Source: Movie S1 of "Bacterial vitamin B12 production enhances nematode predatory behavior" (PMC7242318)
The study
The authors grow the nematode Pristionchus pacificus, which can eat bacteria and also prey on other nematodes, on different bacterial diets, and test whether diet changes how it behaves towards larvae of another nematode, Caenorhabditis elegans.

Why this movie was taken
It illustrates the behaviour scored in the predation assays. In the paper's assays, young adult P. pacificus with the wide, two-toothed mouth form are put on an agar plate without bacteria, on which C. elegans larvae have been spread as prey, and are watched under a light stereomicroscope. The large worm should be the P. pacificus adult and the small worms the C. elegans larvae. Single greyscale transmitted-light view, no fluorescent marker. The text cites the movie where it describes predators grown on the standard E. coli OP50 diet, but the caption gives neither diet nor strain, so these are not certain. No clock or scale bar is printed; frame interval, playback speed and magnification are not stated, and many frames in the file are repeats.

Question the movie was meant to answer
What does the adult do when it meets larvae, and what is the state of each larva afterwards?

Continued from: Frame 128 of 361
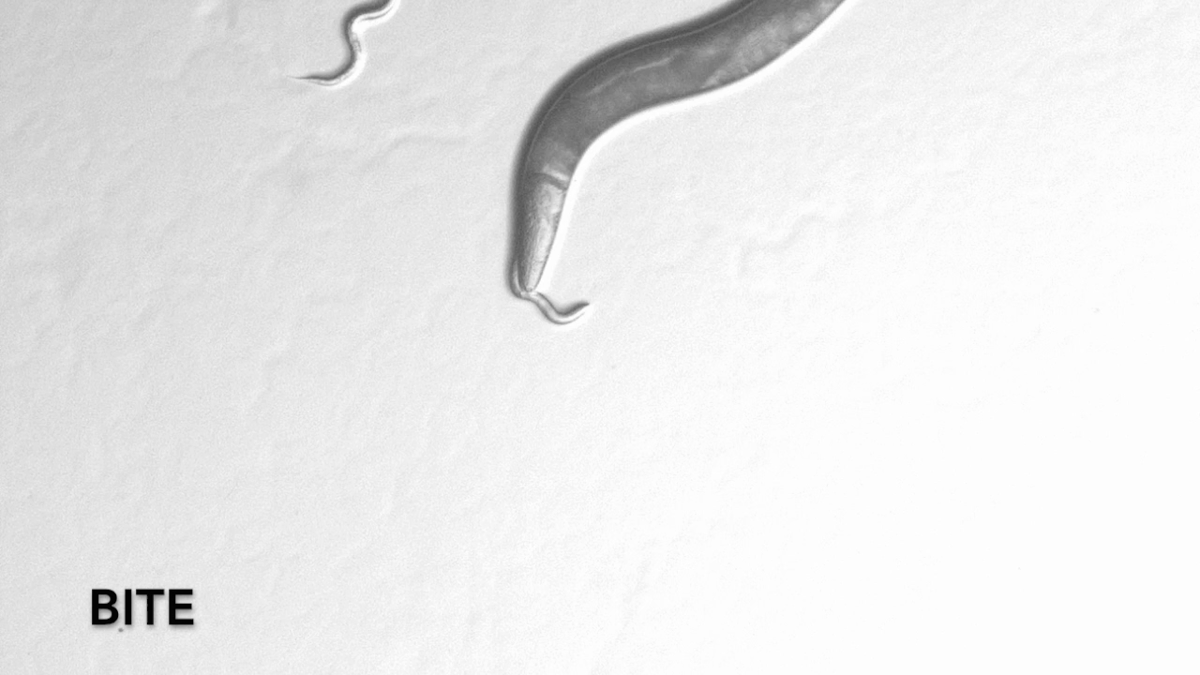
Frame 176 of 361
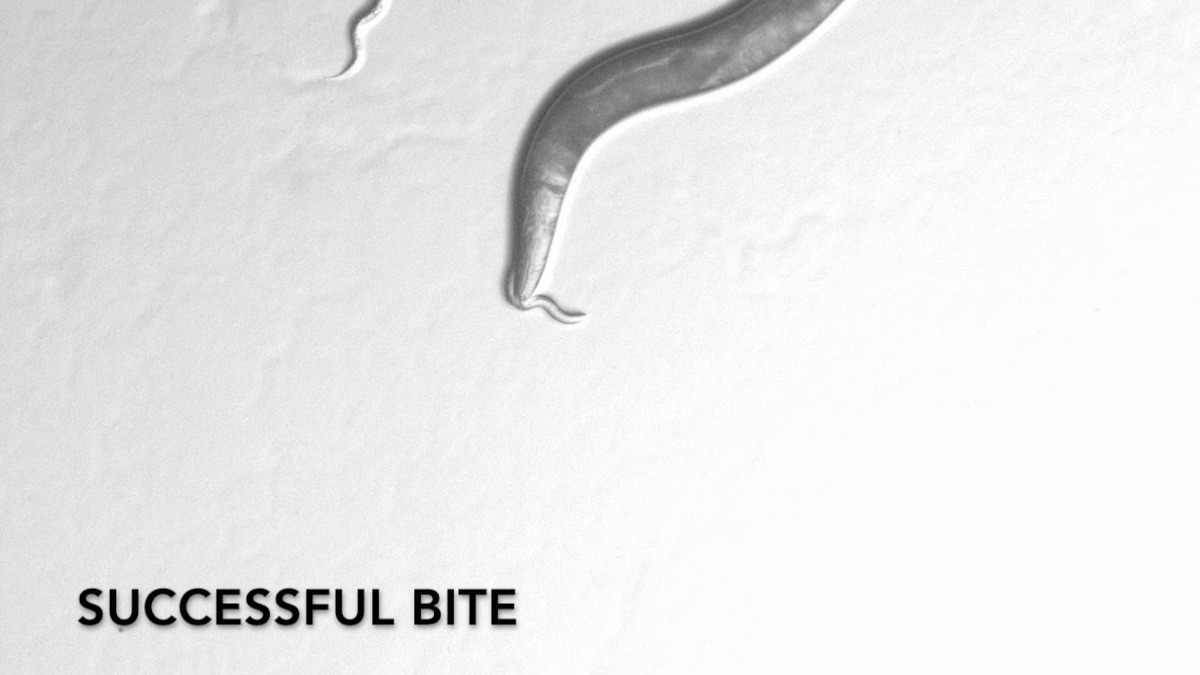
The predator's bite has probably pierced the larva's cuticle: the authors now label it "SUCCESSFUL BITE", although no tear or leaking contents can be resolved. Crawling stays suppressed. The adult's mouth remains on the same part of the prey, with its nose pressing forward only slightly, and its head flexes briefly and then straightens. That flex may lever the teeth or tug the prey, but tooth strokes and pumping remain invisible.

The bitten larva struggles less than before. Its free part relaxes from a hook into a shallow wave and then changes little, without the earlier large reversals. Loss of internal pressure or damage to nerve and muscle would explain this, since body-wall muscles bend a worm against its pressurised interior. Fatigue, firm pinning or a pause would look similar, and repeated frames make stillness weaker evidence. Death and feeding are therefore unproven.

The untouched larva keeps crawling away, its tapered end trailing, so the quieting is specific to the bitten larva.

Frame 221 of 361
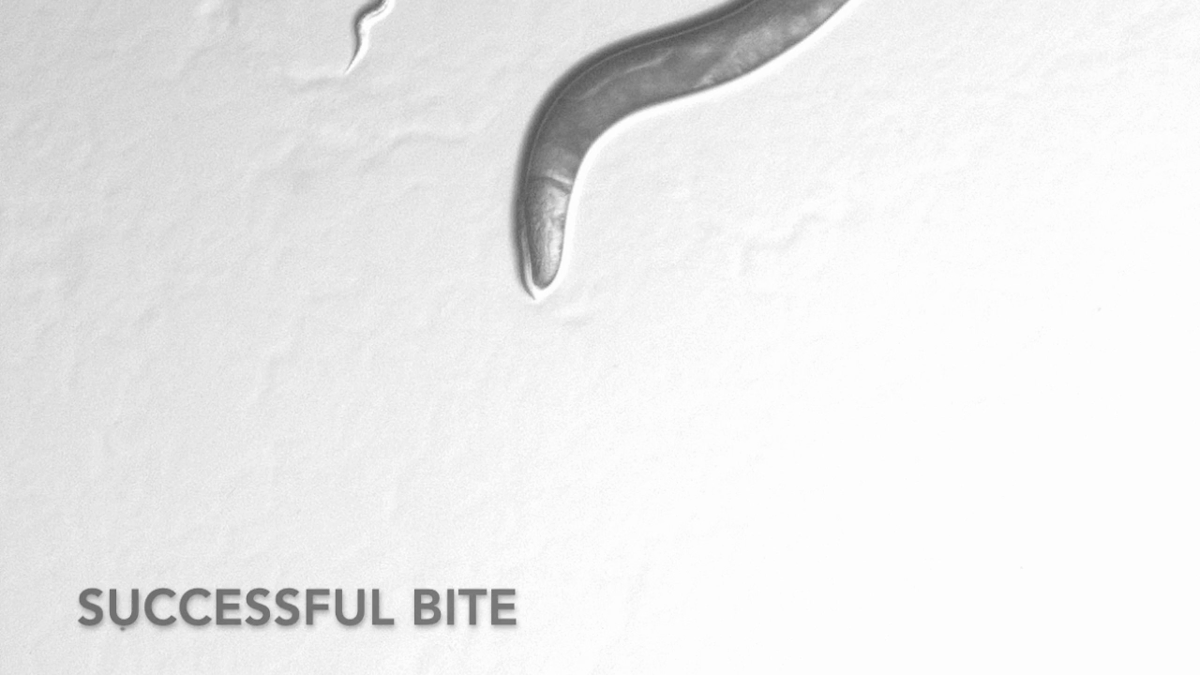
The predator wrenches the bitten larva and then lets it slip from its mouth. Its head first jerks toward the side where the larva's tail lies, moving the nose about a quarter of a pharynx length, and the larva's free end is dragged the same way by a similar distance. That shared motion is the best sign so far that the mouth truly grips the prey; such a jerk could lever the teeth or widen a wound. The head then flicks back by about a third of a pharynx length, but the larva's kinked bite site does not return with it and now lies against the side of the head, clear of the mouth. Neck and head muscles probably drive both flicks, because the pharynx–intestine boundary stays almost in place.

The released larva curls its free end around the adult's nose, then slides tailward until it lies along the outer side of the head, its tip just past the mouth. A last active bend or reversal is possible, but the surface water film could also draw two wet bodies together, so this is weak evidence of life.

The outline beside the head argues against swallowing, and no leakage is visible, so killing and feeding remain unproven. The authors' bite label is fading, which fits the end of the scored bite. The untouched larva straightens its tail but gains little ground.

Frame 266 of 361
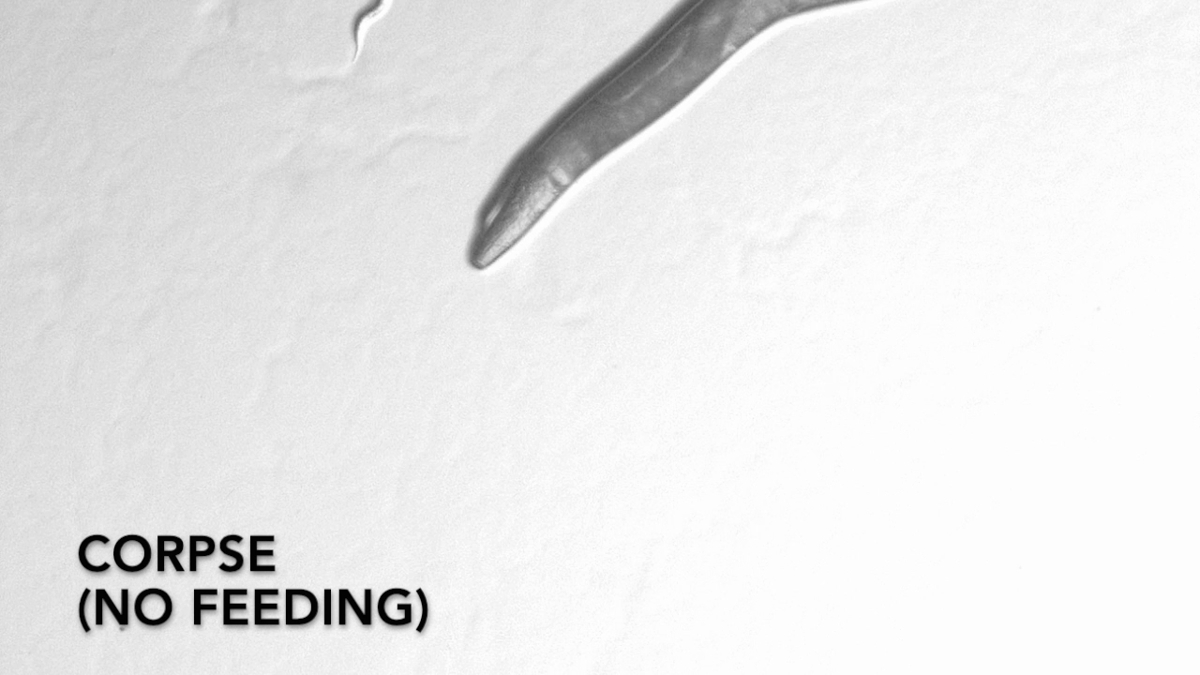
The authors now score the outcome as "CORPSE (NO FEEDING)": the predator has killed the larva without eating it. That argues against an active reversal by the released larva; its last displacement may have been final muscle activity or passive dragging. The death itself cannot be checked here, because what is probably the larva shows only as a slender outline along the adult's head, with no leakage or separate body in view.

The adult is shifting from biting back toward movement. Its head flexes, its nose draws back slightly and pushes forward again, then the whole head swings quickly toward the outer side as the neck bend straightens. The pharynx–intestine boundary ends almost where it began, so this is mostly bending, not crawling away. A small kinked outline beside the head suggests the larva still clings or is pinned there. Ending contact without swallowing fits killing and feeding being separate steps. The untouched larva barely moves.

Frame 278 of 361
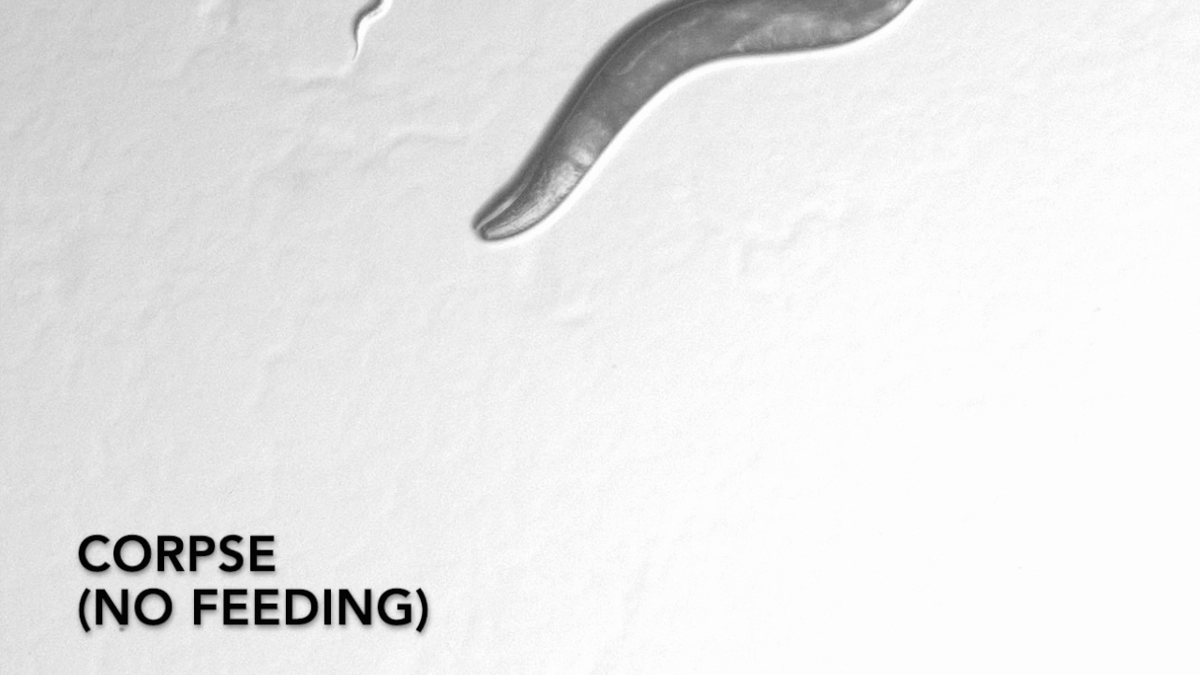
The adult is now backing away from the bite site, turning the earlier head flexing into real locomotion. Against steady agar, its pharynx–intestine boundary and its nose each retreat by roughly a quarter of a pharynx length. The neck first straightens, then the head curls toward the side where the larva lies while the trunk bend deepens. This fits body-wall muscles starting a backward body wave as the suppression of crawling lifts, though the stretch is short and could be a brief readjustment.

The probable larva, scored as a corpse, no longer looks kinked. It lies straight along the predator's head, with a tip just separated from the nose, and shows no clear movement of its own. It seems to retreat with the head, probably held by the surface water film or still snagged somewhere along the head. No swallowing or leakage is visible, consistent with no feeding. The untouched larva stays still.

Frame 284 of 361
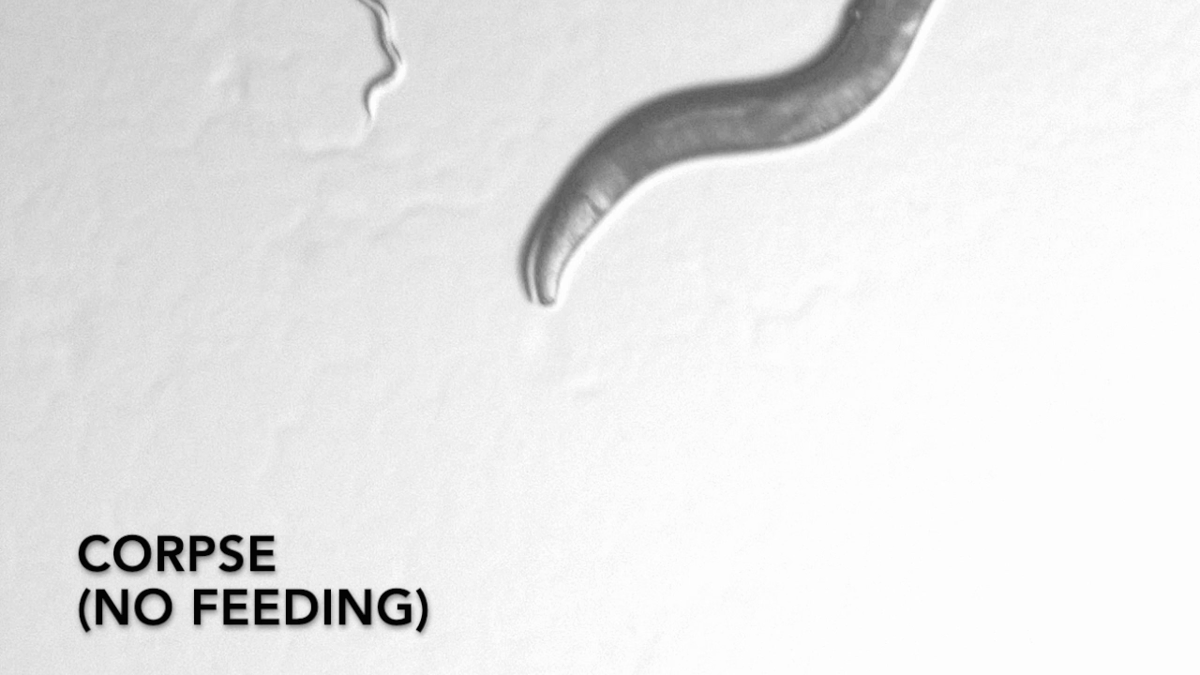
The adult swings its head sharply away from the larva's side, reversing the curl it made before, while its retreat continues. Against the agar, its nose moves sideways by roughly 45% of a pharynx length, and its pharynx–intestine boundary backs up by about another quarter. Head bending and a backward body wave therefore run together. Body-wall muscle on the inner side of the new curve is probably contracting as the trunk bend behind it deepens, as in a body wave or a head swing to free the mouth. The move falls in a single step after repeated frames, so its speed is unknown.

The probable larva travels sideways with the head and bends to match its curve, with no bending of its own visible. A narrow gap separates its tip from the nose. This fits a limp corpse clinging by the surface water film rather than one gripped by the mouth, although contact farther back is unresolved. No swallowing is visible. The untouched larva keeps its place.

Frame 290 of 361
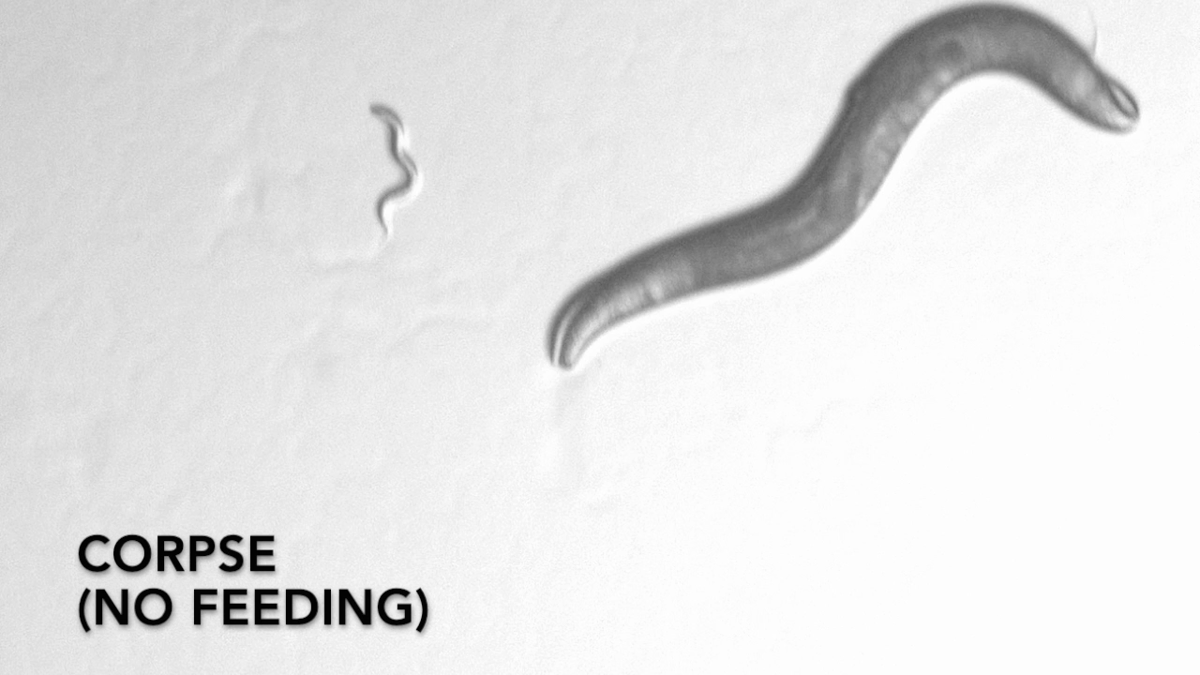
The adult is still backing away from the bite site, and its retreat now outpaces the head swing. Against the agar, its pharynx–intestine boundary and nose both withdraw by roughly 40% of a pharynx length, leaving a faint streak where the head had lain. The neck straightens just behind the head while a deep bend persists farther back, as expected when body-wall muscle drives a backward wave. The move again falls in one step, so its speed is unknown.

The probable corpse retreats too, still pressed along the outer side of the head and curved to match it, with no bending of its own. It is therefore carried, probably by the water film or a snag, and it shows no sign of being swallowed.

The adult's rear is back in view: it appears tightly hooked, with a fine filament that is probably the tail tip, although an adhering larva could explain the small loop there. A bump beside the mid-body is probably one end of the larva that lay against this flank earlier. The untouched larva stays in place.

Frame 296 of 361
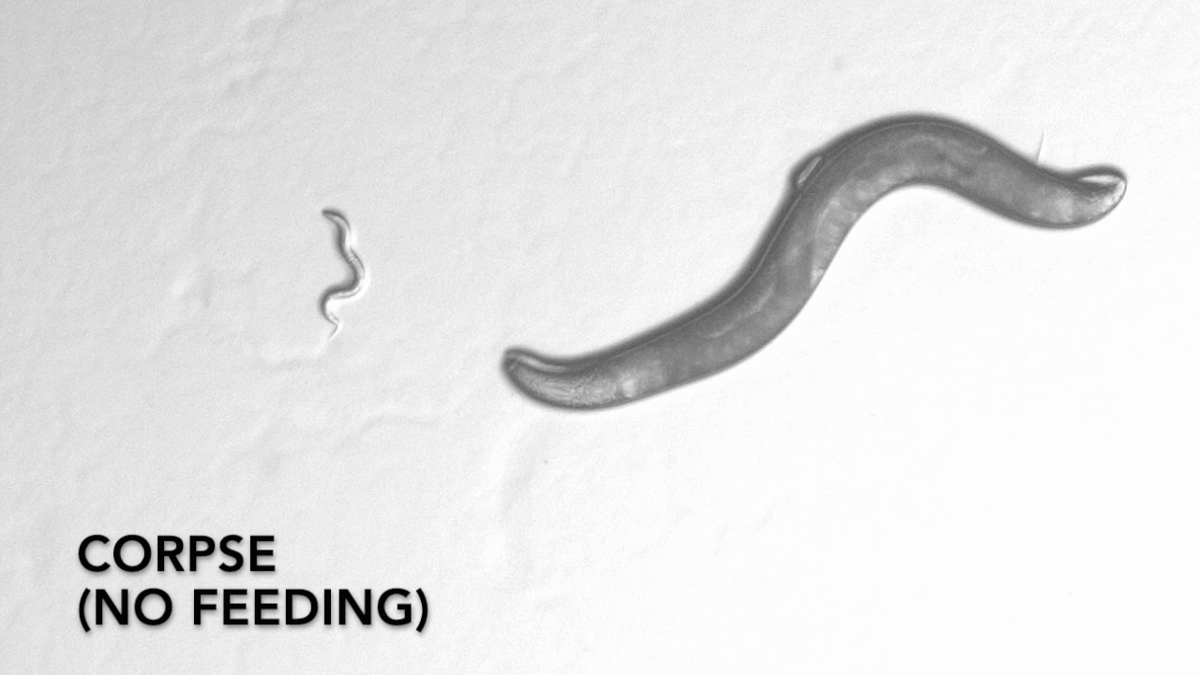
The adult curls its head strongly toward the side where the corpse lies, reversing the previous outward bend, while its retreat continues only slightly. Measured against the agar, its nose swings sideways by nearly a pharynx length, but its pharynx–intestine boundary backs up by only about a fifth of one. Muscle on the corpse's side of the neck is therefore probably contracting. Alternating head swings during a slowing retreat fit reorientation before the next move, although a last probe of the prey is possible. The change falls in one step, so its speed is unknown.

The probable corpse again follows the head, now lying in the hollow of the bend with a narrow gap along part of its length. It makes no visible bend of its own and is not swallowed, which supports passive carriage by the water film or a snag.

In sharper focus the mid-body bump shows a pale gap between itself and the trunk, and it stays near its place on the agar as the adult backs up. This fits the lifted end of a separate larva pressed against the flank, again away from the mouth. The adult's rear stays hooked. The untouched larva barely moves.

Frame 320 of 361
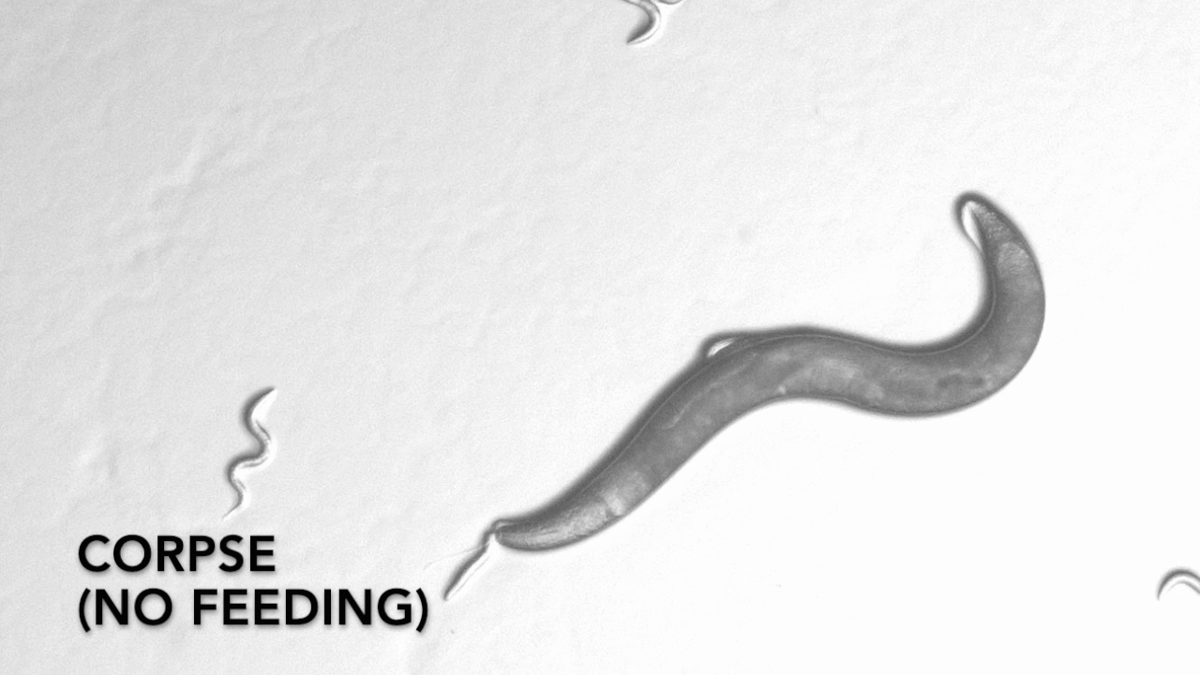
The adult is parting from its prey: it backs away and leaves the killed larva on the agar uneaten. Its head swings away from the curl seen before. Relative to the agar, its nose and pharynx–intestine boundary then withdraw by roughly 60–70% of a pharynx length, while the rear bends into a deeper hook and swings sideways, as expected of a backward body wave.

The larva slides out from beside the head until it lies ahead of the nose. Its free tip then stays almost fixed on the agar while the predator withdraws, so surface adhesion, not crawling, probably peels it away. It remains thin and nearly straight beyond a kink at the mouth, where it may still be snagged. This fits the authors' corpse score without feeding.

The bump beside the trunk opens and flattens its loop and keeps its place on the agar while the adult's body slides past it, as a living larva clinging to the flank would. The predator still ignores it. The untouched larva curls and opens one end, so it is alive.

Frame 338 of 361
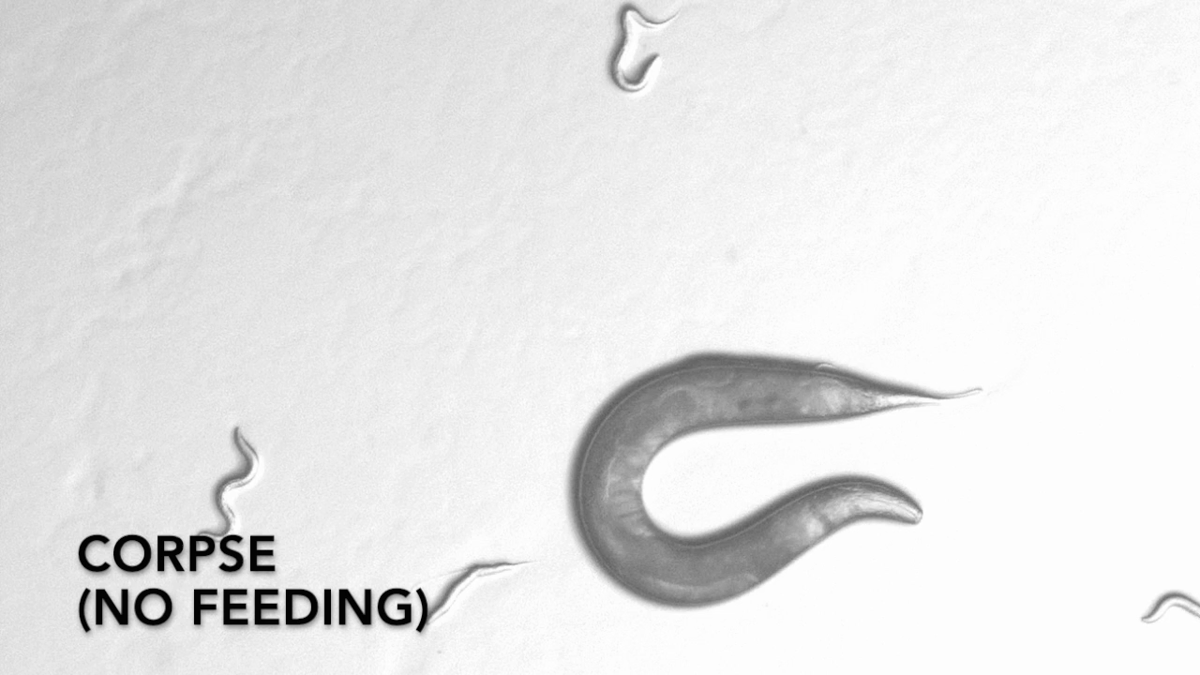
The predator lets go of its prey and leaves by a reversal followed by a deep turn. As the retreat switches to forward crawling, the trunk slides through a tight bend and the head curls back alongside the tail, almost reversing its heading. A small pale notch at mid-body travels with the trunk and is probably the vulva. It lies on the inside of the bend, so ventral body-wall muscle probably drives the turn, as in the ventral turns of *C. elegans* escape (PMC3614513).

The corpse stays fixed on the agar, sharply kinked and with its tapered end extended. It now spans only about two-thirds of the larva's length before contact, with most of the loss on the tail side of the kink. Lost pressure, muscle contraction or a hidden fold could explain that. Its head end flexes faintly once and relaxes, which may be residual muscle activity or settling in the water film; otherwise it is still while other larvae change posture. This supports the authors' score of death without proving it. The adult abandons it uneaten, though why it did not feed cannot be seen.

The adult's hooked rear unfolds into a long filament, so the earlier loop was its tail rather than an adhering larva. The bump beside the trunk flattens from view, as if the clinging larva now lies along the flank.

